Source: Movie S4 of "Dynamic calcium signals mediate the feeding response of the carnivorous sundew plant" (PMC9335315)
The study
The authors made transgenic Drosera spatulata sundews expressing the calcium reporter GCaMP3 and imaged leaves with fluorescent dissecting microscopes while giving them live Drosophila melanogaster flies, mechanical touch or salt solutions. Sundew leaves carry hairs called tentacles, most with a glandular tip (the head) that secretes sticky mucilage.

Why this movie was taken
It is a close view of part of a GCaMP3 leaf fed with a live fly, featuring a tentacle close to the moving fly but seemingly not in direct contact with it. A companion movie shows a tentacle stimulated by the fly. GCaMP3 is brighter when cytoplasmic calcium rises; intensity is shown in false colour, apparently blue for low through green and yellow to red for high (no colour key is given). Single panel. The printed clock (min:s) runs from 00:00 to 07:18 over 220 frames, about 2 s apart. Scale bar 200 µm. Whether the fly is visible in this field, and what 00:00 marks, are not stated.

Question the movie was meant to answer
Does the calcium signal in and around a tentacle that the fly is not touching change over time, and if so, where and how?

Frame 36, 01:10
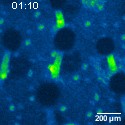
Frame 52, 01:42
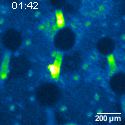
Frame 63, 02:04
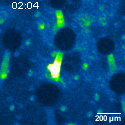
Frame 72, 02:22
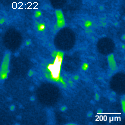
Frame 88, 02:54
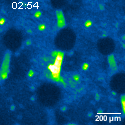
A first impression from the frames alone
Calcium rises start on the leaf side of the stalk and move toward the head. Seen: relative to each region's own starting level, the near-head part of the central stalk lags its base by about 10-20 s and that of the left-edge stalk by about 30 s. The lower stalk rises first at its frame-edge end and dims there while the near-head part still rises. Known: touch-evoked action potentials in Drosera start below the head and run to the base. Inference: these tentacles may be recruited from the leaf blade, so the stalk could carry information both ways. Pigmented heads may hide an earlier event there, and display saturation hides the true basal peak.

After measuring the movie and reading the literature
Untouched sundew hairs light up from the base
On one sundew leaf with a live fly, three of five hairs that the fly was not seen to touch clearly showed calcium rising low on the stalk before near the sticky head, the opposite of the order in one fly-stimulated hair.

A sundew tentacle is a stalk with a sensory, sticky head. The source paper says tentacles touched by the fly send calcium from head to base; for untouched neighbours it reports a rise and outward blade waves, with no direction along the stalk.

What could not be tested comes first. There is one leaf, heads are opaque, contact by fly legs cannot be excluded, and no movie touches one head while following a neighbour. Cause and route are therefore inference.

The false colour converts cleanly to intensity. Before correction for blade light, half-rise times run base-first in all five stalks. Because the images are wide-field, I subtracted the blade signal beside each stalk. The lag stays clear in three of five: central +14 s, left +30 s, lower +25 s, with similar 25% times. The top stalk is marginal (+9 s at half-rise, +4 s at 25%, none at first onset). The right stalk loses the order (-1 s) or reverses it (-6 s at 25%). The central stalk is earliest about two thirds of the way down, not at its lowest point, and the lower stalk's true base is out of frame.

The contrast is S3: one fly-stimulated stalk, head first, base about 84 s later. The method is therefore not biased toward the base, though this is one stalk and possibly another leaf.

S4 is a rotated crop of S2, so S2 is not a replicate. It places the visible fly body outside the field, although its shadow nears one corner. S2's 8 s sampling mostly cannot resolve the lag: outside the S4 field one stalk is clearly base-first, and one beside the fly is head-first.

Does the blade wave arrive first? Results are mixed. Blade leads the right stalk and one flank of the left; it is level with the top and lower stalks; it is later than the central base and later on a full ring around the left. Since tentacles fire in turn over four minutes, each with a spreading halo, arrival from the leaf side remains my favoured account, about 0.55, but the visible surface wave is not shown to carry it. A hidden head event is the main rival.

Published action potentials run from below the head to the base. Touched Arabidopsis trichomes show a basal rise and concentric waves, matching the halo but not an ascent in an untouched hair. What is left as new is the order in three of five untouched stalks, found in no paper in a limited open-access search. Faster, unsaturated imaging of neighbours of one touched head would settle it.

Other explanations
1. Hidden head event (leg contact, mucilage pull, or an action potential from below the pigmented head) that opens calcium entry sooner near the base: about 0.25. For: heads are opaque; published action potentials run head to base; the fly's blurred shadow nears one corner of the field at S2 frames 16-17; the source paper says bent tentacles respond 'throughout the stalk or near the base'. Against: the S3 fly-stimulated stalk has a slow head-to-base wave; S4 tentacles fire minutes apart.
2. Each tentacle fires on its own, the lower stalk being most excitable: about 0.1. For: traces start high and fall, so tentacles were already active at time 0; central is earliest mid-stalk. Against: ordered timing across the field.
3. Blade light or blur mixed into the stalk: about 0.07 as the whole account. It explains the right stalk; left, lower and central survive subtraction.
4. Saturation, drift or threshold: below 0.03; 25% and 50% times agree in the three firm stalks and S3 gives the reverse.

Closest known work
Nearest: PMC9335315 (source, opened). Same recording; it reports head-to-base waves in contacted tentacles and a rise plus outward blade waves in untouched ones. Left as new: only the base-end-first order in 3 of 5 untouched stalks.
PMC10181276 (opened at passages): Drosera action potentials start just below the head and run to the base 'but not to the trap tissue'; electrical, stimulated tentacles, opposite direction.
PMC8904797 (opened at passages): touched Arabidopsis trichomes show a rise at the base, then concentric waves at 1.0 um/s; same outward halo, but the hair was touched and no ascent along an untouched hair is described in the passages read.
PMC9740574: not opened, abstract only (movement). Darwin on an influence passing from central to outer tentacles is recalled, untested; a check found no text.

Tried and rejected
Saturation, drift and repeated frames as the cause. Blade contamination: removes or reverses the order in the right stalk, not in left, lower or central. Visible blade wave leading every stalk: rejected for central, mixed for left. S2 as a replicate: rejected, S4 is a crop of it. S3 could not be placed in S2 (best r about 0.4 in the fitted registrations, 0.68 in a coarse template search), so whether it is the same leaf is unknown. S2 automatic stalks: lags of +59 and +80 s discarded after seeing them as poor head assignment or fly interference. The flank signal of the lower stalk is too noisy to time. A check returned nothing.

